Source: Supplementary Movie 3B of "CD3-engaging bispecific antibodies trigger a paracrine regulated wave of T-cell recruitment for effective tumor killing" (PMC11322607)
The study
The authors print tumoroids of BT474 cells (human HER2+ breast cancer line) into collagen gel, add healthy-donor human T-cells and bispecific antibodies on top, and use confocal imaging to follow T-cell behaviour and tumor cell viability. The antibodies bind CD3 on T-cells with one arm and HER2 on tumor cells with the other, and differ in affinity or HER2 epitope.

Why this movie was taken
It is one of a pair comparing two antibodies at finer time resolution. Here the antibody is CD3wtxHER2-153 (1 µg/mL), with high affinity for CD3 and for a membrane-distal HER2 epitope; Movie 3A uses one binding a membrane-proximal epitope (169). Blue: Hoechst, tumor nuclei. Green: CellTracker CMFDA, T-cells. Red: propidium iodide, dead cells. The left panel appears to be the merge and the right panel green only (unlabelled). Single z-section through the tumoroid centre, 1 min interval, stated as 8 h from 36 h after adding T-cells and antibody; the file's 341 frames would cover about 5.7 h. Scale bar length is not stated for the movie.

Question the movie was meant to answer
How do T-cells behave at and around the tumoroid over these hours with this antibody, and does their number or position change?

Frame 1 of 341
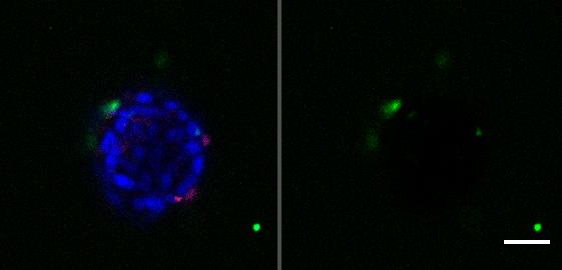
The system is a cluster of HER2+ BT474 cells held in collagen, facing human T-cells that must crawl through the gel to reach it. The bispecific antibody lets a T-cell treat any HER2-bearing cell as its target: one arm holds HER2 far from the tumor membrane, the other binds CD3, bypassing antigen recognition by the T-cell receptor. In other work, CD3 clustering at such contacts triggers an arrest signal, synapse formation and release of perforin and granzymes, while T-cells engaging targets secrete chemokines such as CCL3 and CCL4 that recruit more (PMC7669268). Epitope distance can matter: against FcRH5, a large myeloma target, membrane-distal CD3 bispecifics formed poor synapses (PMC5357723). The movie tests whether T-cells stay, leave or accumulate.

At 36 h the tumoroid is still largely intact, with a near-continuous rim of Hoechst-stained nuclei; the dimmer core may reflect poor dye or light penetration rather than cell loss. Few T-cells are engaged in this plane. A soft-edged CMFDA patch lies against the margin, about three times the area of the compact, round T-cell that sits apart in the gel, so it is probably an out-of-focus cell or more than one. Small CMFDA spots at the rim could be parts of T-cells or debris. Propidium iodide marks a few dead cells at the edge and, weakly, just inside the upper rim, so killing may have begun, though their identity is uncertain.

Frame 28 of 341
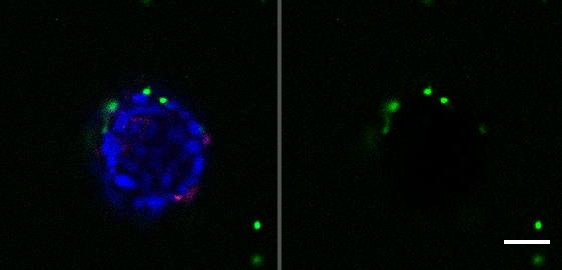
Over about 27 minutes, T-cells reach the tumoroid surface and patrol it, and only one settles. It is the faint cell first seen above the tumoroid: it crosses the last stretch of gel in about 5 minutes, rounds up at the upper margin and then shifts by less than a cell diameter for some 22 minutes, as if arrested at a contact. That fits CD3 engagement stopping a T-cell, though a synapse cannot be seen here.

Other T-cells keep moving even when they touch it. As it arrives, one crawls from beside the large labelled patch, passes beneath it and continues along the upper rim. About 18 minutes later another follows the same route, moving roughly one T-cell diameter per minute, and lies just past the anchored cell at the end, still in transit rather than arrested. Another climbs the flank over several cell lengths until it lies against the patch. The small rim spots are therefore more likely crawling T-cells than debris, while the patch stays put and is probably more than one cell or out of focus. Some disappearances may be cells leaving the section. Propidium iodide labelling is unchanged, so no new killing is evident in this plane.

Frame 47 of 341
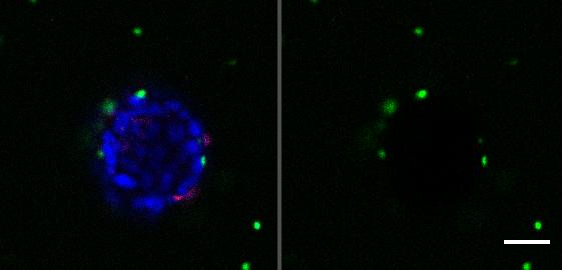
T-cells become more frequent in the gel, from about two to four in view, while the number at the rim holds near four, so lasting attachment remains the exception. The upper-margin T-cell keeps its place for the whole 19 minutes while it flattens against the rim, briefly puts out a short extension (or touches a neighbour) and rounds up again. This active anchoring, now about 41 minutes long, fits sustained CD3-HER2 engagement. Its transient neighbour turns back toward it and fades within 3 minutes.

A T-cell leaves the large patch outward and passes above the anchored cell before fading, which supports a patch of several cells. Others cross the gel and appear on both flanks. On the flank opposite the patch, one descends about four cell diameters in 4 minutes, then stays nearly in place for the last 7 or so, perhaps a second engagement. Chemokines from activated T-cells could be drawing cells in, but random crawling through one optical section would look similar. A T-cell also descends just inside or over the other flank's outer nuclei.

The round T-cell in the gel has not moved, so arrest alone does not prove antibody engagement. Propidium iodide shows no clear new death.

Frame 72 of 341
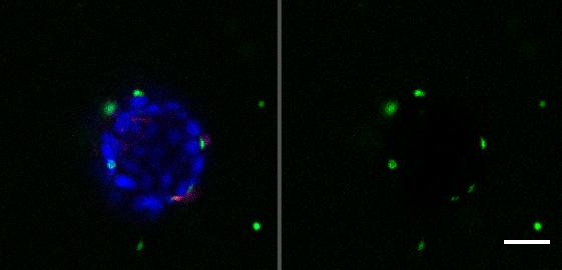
T-cells are now circulating around the tumoroid surface more than settling on it, with about six labelled bodies at the rim, up from four. On the flank opposite the patch one probably shuttles: it climbs several cell diameters to the upper rim, turns back, and repeats this twice, at roughly one cell diameter per minute. The apparent second engagement there is therefore better explained as a crawling cell that paused. Another T-cell follows the lower margin past propidium iodide-positive material for several cell lengths. Collagen and the compact rim could guide such crawling, with antibody contacts too brief or weak to stop it.

The upper-margin T-cell remains anchored, now for about 66 minutes, still changing shape. A T-cell from beside the patch reaches it around 16 to 18 minutes, touches it and returns toward the patch, so some of its extra lobes are visitors. A compact T-cell newly overlies the rim nuclei on the patch's flank. The core shows no clear T-cells, although signal there may be attenuated.

Away from the tumor, a crawling T-cell stops in the gel for some 17 minutes, again showing that pausing need not require HER2. Propidium iodide shows no clear increase, so this traffic has no visible killing yet.

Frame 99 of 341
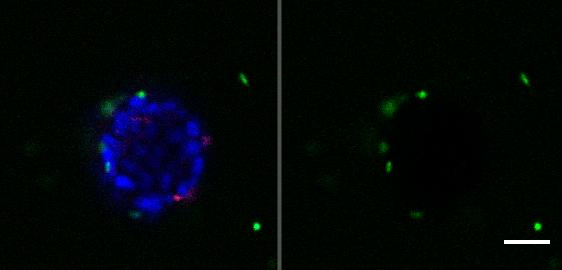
T-cells are still exchanging at the tumoroid surface rather than accumulating: labelled bodies at the rim fall from about six to four in view. The compact cell that overlay the rim nuclei slides down the flank and off the rim within 5 minutes. On the opposite flank, two thin T-cells lie in line against the rim; the upper one climbs to propidium iodide-positive material, and that flank is almost empty by 13 minutes. Later a T-cell emerges beside the dead material at the lower margin and crawls along it to the other side in about 7 minutes, and others reappear on the patch's flank. The earlier rise in traffic was thus a fluctuation, not sustained recruitment. Cells could be detaching or crawling around the curved surface out of this section.

The upper-margin T-cell is the exception: anchored for about 93 minutes, it shifts only slightly and alternates between compact and two-lobed, consistent with a durable CD3-HER2 contact. The adjacent patch extends faintly toward it, perhaps another cell moving there.

In the gel, the paused T-cell probably resumes crawling after about 30 minutes, so its stop was reversible. Propidium iodide labelling is essentially unchanged, even below the anchored cell, so prolonged contact has not yet produced visible death here.

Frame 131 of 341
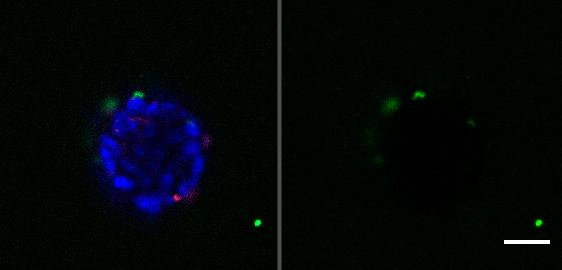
T-cells keep making short visits to the tumoroid, and fewer occupy this plane, so there is still no net accumulation. On the flank below the large patch, two T-cells lie together against the rim at 5 minutes, but they part and the site is empty 6 minutes later. At about 18 minutes a compact T-cell emerges beside the patch, passes inward of the outermost nuclei under the anchored cell and, though dim, can be followed along the upper rim to the opposite flank by the end. Its loss near the anchored cell is therefore continued crawling, at under one cell diameter per minute, not detachment. High-affinity CD3 binding evidently does not by itself guarantee arrest.

The upper-margin T-cell has apparently held its site for about 125 minutes, alternating between compact and two-lobed. It probably keeps remodelling its actin while attached, or visitors join it.

The round T-cell in the gel briefly elongates and shifts by less than half its diameter, so it is probably alive but barely migrating. A small propidium iodide-positive point appears at the upper rim, one to two T-cell diameters from the anchored cell, at about 5 minutes and remains. It is the first new labelling here, far smaller than a nucleus, so a dying cell's edge, debris or material drifting into the section are all possible.

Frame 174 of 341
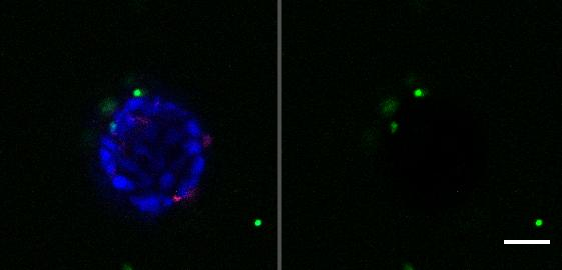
T-cells keep visiting the tumoroid surface without accumulating. At 14 minutes one lies on the flank and another at the lower margin, each beside propidium iodide-positive material, yet both move on: the lower one can probably be followed past the dead material and up the flank within 10 minutes, so dead cells or debris do not hold them. Two or three more then climb the patch's flank. Some pass just inside or over the outer nuclei, about two cell diameters from the tumoroid edge, and one probably re-emerges next to the anchored cell within about 5 minutes, so a position inside the rim need not mean lasting entry. A T-cell below the patch at the end may be this visitor returning. In the gel, a faint T-cell appears to crawl away from the tumoroid, so traffic is not purely inward.

The upper-margin T-cell has held its site for about 168 minutes, but its behaviour changes abruptly about 24 minutes into this interval: within 1 minute it goes from flattened or lobed to round and bright and sits about a third of a cell diameter farther from the nucleus beneath. It may be loosening its contact, or simply contracting while still attached. It remains propidium iodide-negative, and there is no clear new tumor cell death.

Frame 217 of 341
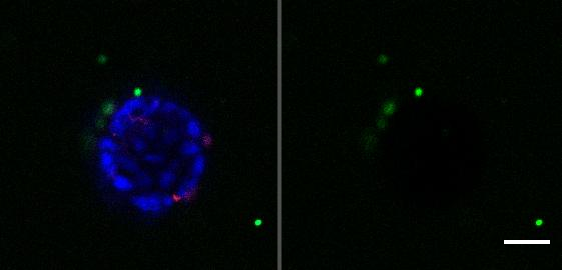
T-cell traffic surges and then subsides, again leaving one persistent T-cell at the tumoroid surface. The cell below the large patch probably shifts toward it and back over 14 minutes, as if probing one stretch of rim, but has gone by 21 minutes. Around minute 14, other T-cells appear near the anchored cell, over rim nuclei and in the gel. Two thin cells then lie along the opposite rim. One seems to stop and round up beside propidium iodide-positive material within 7 minutes, yet that site is empty 7 minutes later. It may have formed a short contact, or rounded up before leaving this section. Over the last 10 minutes a T-cell crawls along the upper rim from that side, passes beneath the anchored cell and stops below the patch, so the upper rim is travelled in both directions.

The upper-margin T-cell has now held its site for about 211 minutes, so the rounding I suggested might be loosening has not led to detachment. It now looks much like the round gel cell, so passive lodging or low motility could explain its persistence as well as a CD3-HER2 synapse. Propidium iodide shows no clear new killing.

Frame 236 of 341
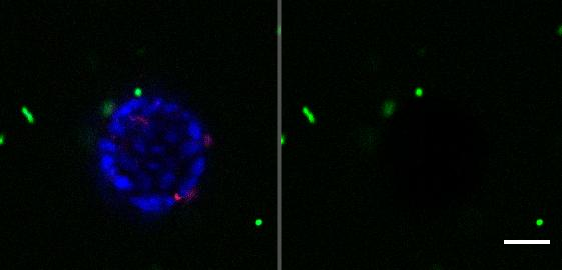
T-cells remain motile around the tumoroid, and some of that movement is away from it. In the gel beyond the large patch, a T-cell enters this plane at 10 minutes. It is probably the same cell that then zigzags outward by two to three cell lengths over 9 minutes, alternating between compact and stretched shapes as a crawling cell does. Any attractant from the tumor is therefore not strong enough to direct every cell inward.

At the rim, a small T-cell appears beside propidium iodide-positive material at 3 minutes, dims and is gone by 10. The cell below the patch is also lost. Inside the tumoroid, a faint CMFDA spot about three T-cell diameters from the edge is visible for some 12 minutes and drifts by roughly one cell diameter, far slower than rim crawlers. It could be a T-cell squeezing through the core, dimmed by overlying tissue, or one above or below the section.

The upper-margin T-cell, in place for about 230 minutes, is round and motionless, as still as the gel cell, so nothing now shows active adhesion. An established propidium iodide-positive body just inside the upper rim brightens, which could be dye uptake or a shift into focus; no new dead cell appears.

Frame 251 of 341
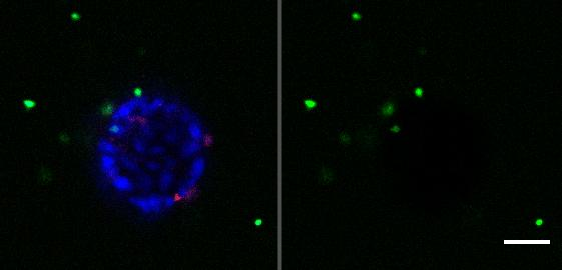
T-cells keep probing the tumoroid from the gel without building up on it. Late in the interval the large patch brightens and extends toward the rim; a minute later a compact T-cell lies at its lower edge and by the end overlies a rim nucleus about two cell lengths down the flank. It therefore most likely crawled out of the patch, which supports my view that the patch includes more than one cell. The overlap could mean entry between tumor cells or a position just above or below them.

Nearby traffic runs both ways: one T-cell heads inward while fading out of this section, as a fainter one crawls along and then away from the flank. The cell I described as zigzagging outward rounds up for a few minutes, then stretches and moves again, so pausing is part of its normal motility without tumor contact.

The upper-margin T-cell remains in place, now for about 245 minutes. Propidium iodide shows no clear new death.

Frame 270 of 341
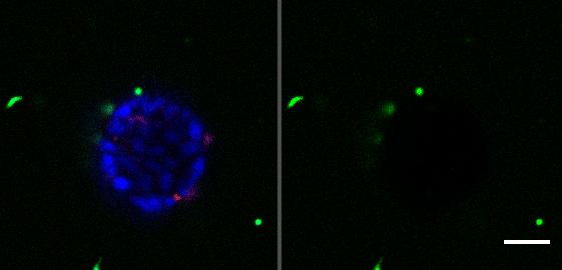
T-cells are mostly passing by or leaving the tumoroid, so its surface still gains no new lasting contact. The T-cell over the rim nucleus is back outside the rim within a minute and has faded by 3, making stable entry between tumor cells unlikely. A faint T-cell crawls along the opposite upper rim for about 5 minutes before it is lost. Several cells head outward: one crosses the gel above the anchored cell and moves away, and another enters from below, then turns back before touching the tumor. If they carry antibody on CD3, it leaves them motile.

The crawler beyond the patch stretches and contracts nearly in place for 16 minutes, then shifts outward in the last 3.

The upper-margin T-cell stays, compact, for about 264 minutes. The small propidium iodide spot near the nucleus just visited is no brighter than it was before the visit, so the contact left no visible kill. The small propidium iodide-positive point at the upper rim is fading, which suggests a fragment dispersing or leaving the section rather than a dying cell filling with dye.

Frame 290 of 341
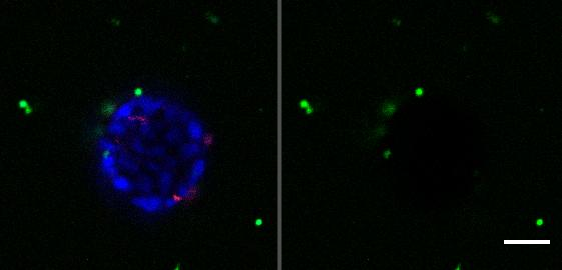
T-cells are still patrolling the tumoroid, but one now lingers on a single stretch of rim. A thin T-cell lies below the large patch at 3 minutes. From 7 minutes onward a small T-cell overlies nearby rim nuclei, shifting in, out and along by about a cell length and still present at 20 minutes. If this is one cell, it stays motile while held locally, as repeated CD3-HER2 contacts without full arrest might produce. Successive visitors, or a cell just above or below the nuclei, would look similar.

On the lower margin, a T-cell probably crawls along the rim for several cell lengths between 10 and 17 minutes, reaching propidium iodide-positive material, then is gone 3 minutes later. Dead material again does not hold it.

The crawler beyond the patch keeps changing shape while drifting slightly back inward, so its earlier outward shift was not a sustained departure.

The upper-margin T-cell remains after about 284 minutes. The propidium iodide-positive body inside the upper rim brightens further, but no new dead cell appears.

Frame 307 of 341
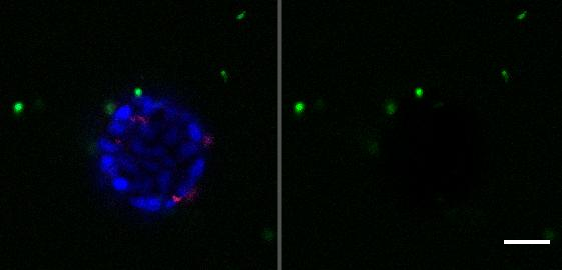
T-cells keep turning over at the tumoroid surface, and one that looked immobile changes its behaviour. The round T-cell in the gel holds its place until minute 13, elongates at 14, then moves nearly two cell diameters in 3 minutes and dims as it leaves focus. The shape change suggests that it crawled, so its hours-long rounded state was probably a reversible pause rather than death, though a passive displacement cannot be excluded. The similarly round upper-margin T-cell, in place for about 301 minutes, might also resume.

The T-cell lingering below the patch is almost lost within 3 minutes. A faint T-cell then seems to descend the flank from the patch's lower part, sharpens at 9 minutes and is gone by 14, supporting a patch of several cells. On the opposite rim, one probably slides past propidium iodide-positive material within 3 minutes and disappears; a T-cell just above it crawls outward. Such transits fit contacts too weak or brief to arrest migration. Propidium iodide shows no clear new death.

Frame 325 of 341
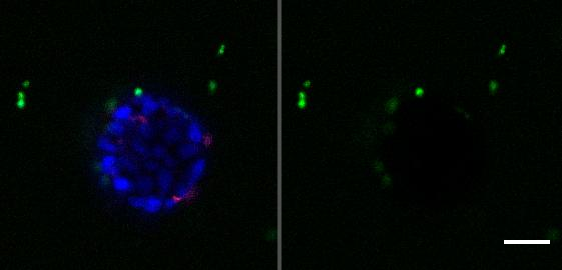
T-cells keep scanning the tumoroid and the gel around it, and approaching the tumor does not commit a cell to contact. One crawls inward through the gel for about 9 minutes, then reverses short of the rim and drifts outward, with no sign of directed recruitment.

At the surface, a T-cell sharpens over rim nuclei below the patch at 3 minutes and has faded by 9. Two small T-cells lie on the lower margin at 3 minutes. By 6, one has probably moved just outside the rim, and the site is nearly empty by 9. A small T-cell near the anchored one holds its place for 9 minutes, then stretches along the rim, as if a brief contact gave way to crawling; faint signal farther along at 18 minutes may be the same cell.

The crawler beyond the patch repeatedly stretches while a second, separate T-cell sharpens and approaches it. The former round gel cell, if correctly identified, stays faint and has barely moved since leaving its site.

The upper-margin T-cell persists after about 319 minutes. Propidium iodide shows no clear new death.

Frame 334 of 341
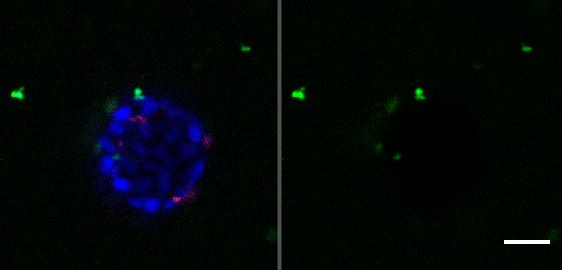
T-cells are crawling over and possibly into the tumoroid rim, and one meets the long-anchored T-cell. Below the patch, a T-cell sharpens at the margin by 2 minutes, then shifts progressively inward until it lies just inside the outer nuclei from about 6 to 9 minutes, some two cell diameters from the tumoroid edge. This directed path fits squeezing between tumor cells, where HER2 contact would increase. Earlier visitors on this flank reached a similar depth and were lost within a few minutes, so crawling over the curved surface remains possible.

Another T-cell appears at the patch's lower edge at 6 minutes. It is probably the one stretched toward the anchored cell at 8 and beside it at 9, making it two-lobed, as visitors have done before.

A T-cell on the opposite upper rim slides toward the anchored cell, then disappears before reaching it. In the gel, one crawler heads outward while another fades from the section. The anchored T-cell persists after about 328 minutes, and propidium iodide still shows no clear new death.

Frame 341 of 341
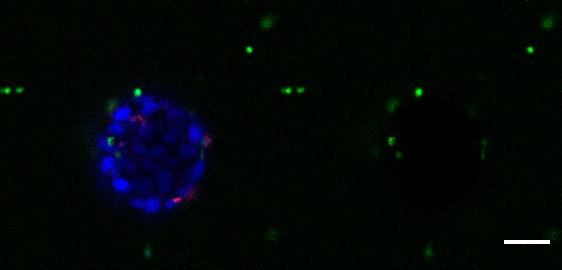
T-cells end the movie as they began, mostly crawling over the tumoroid, with a few possibly working into its rim. The visitor beside the anchored T-cell does not stop: within 1 minute it is a thin cell just past it, and it then fades along the upper rim, so meeting a settled T-cell did not hold it. Below the patch, the T-cell just inside the outer nuclei keeps its place, though dim, now for about 10 minutes, longer than earlier visitors at that depth. A second elongates at the margin and shifts inward beside it by 7 minutes. A shared entry route would explain this, but both could lie over the nuclei. A thin T-cell also stretches along the opposite flank.

In the gel, the bright crawler and the separate T-cell that had come alongside it meet and then part as two bodies, with nothing that requires division.

The anchored T-cell has lasted about 335 minutes. Overall, contacts turned over without sustained accumulation. Propidium iodide gained only small points and a brighter established body in this plane, not clear whole-cell deaths, although killing before 36 h, elsewhere or later remains possible.

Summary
The bispecific antibody should link T-cells to BT474 cells through CD3 and HER2, so that contact triggers arrest, killing and cytokine release. Here, from 36 h, T-cells mostly scanned the tumoroid. They crawled through collagen and followed the rim at roughly one T-cell diameter per minute, reversing, passing one another and crossing dead material without stopping. Most left their sites within minutes, moving both inward and outward. Labelled bodies at the rim rose to about six around 50–70 min, fell to about two to three between 220 and 270 min, and returned to about five at the end.

One T-cell was the exception. It crawled in from the gel, reached the upper margin by about 6 min and apparently held that site for about 335 min. It flattened and changed shape early, rounded abruptly at about 154 min and later became as motionless as a round T-cell lying in the gel. Other T-cells repeatedly crawled beneath it. At the end, one and then a second T-cell moved just inside the outer nuclei on one flank, a depth earlier visitors had also reached briefly.

The tumoroid kept its size and rim of nuclei. Overall propidium iodide area stayed nearly flat. One body inside the upper rim roughly doubled in brightness, and a small point appeared near the anchored T-cell at about 100 min and later faded; neither is a clear new whole-cell death.

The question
Largely answered for this plane. T-cells stay motile around the tumoroid, with brief contacts and one durable one, and positions turn over constantly (compare frames 99, 236 and 290). Numbers fluctuate at the rim without sustained accumulation, although T-cells in the surrounding gel rise from about two to four in view after about 235 min. In the paired Movie 3A (epitope 169), about five times more T-cell signal lies at the tumoroid, clustered at one pole, and propidium iodide area more than doubles. In Movie 2 the 153 tumoroid gains neither T-cells nor propidium iodide over about 55 h, while the 169 one fills with both. This fits the membrane-distal epitope failing to start stable engagement and recruitment, as reported for distal epitopes on FcRH5 (PMC5357723). It is not proof: these are single tumoroids, there is no no-antibody control, a single section cannot give total numbers, and dim signal in the core limits detection there.

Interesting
1. The anchored T-cell stayed for over five hours without clear death beneath it, and its late stillness matched a T-cell touching no tumor. It could be a non-lytic synapse, an exhausted or non-cytotoxic cell, or simple lodging. Its persistence is fairly certain; the cause is unknown. Calcium, actin and granule reporters, with CD4/CD8 labelling, would separate these.

2. Brief visits might still deliver sublethal hits. In other solid-tumor cells, damage from several cytotoxic T-cells adds up to death only when hits come close enough together, within about 50 min, and it is repaired when T-cells are sparse (PMC8410835). Low density here could keep tumor cells below that threshold; this is a guess. Calcium or membrane-damage reporters in the BT474 cells would test it.

3. T-cells repeatedly appeared just inside the outer nuclei of one flank, and a faint one about three cell diameters deep for some 12 min around 216–228 min. Most were gone within about 6 min; only the first of the last pair stayed about 10 min, to the end. These could be real entries at a weak point or cells above or below the nuclei. Confidence is low to moderate. Fast z-stacks with a tumor membrane label and longer recording would decide.

4. T-cells paused, rounded and sometimes resumed crawling in the gel, away from tumor cells. Stopping therefore need not mean target engagement, and scoring arrest by speed alone could mislead. Tracking in 3D with no antibody, a CD3-only control and HER2-negative tumoroids would measure the baseline.

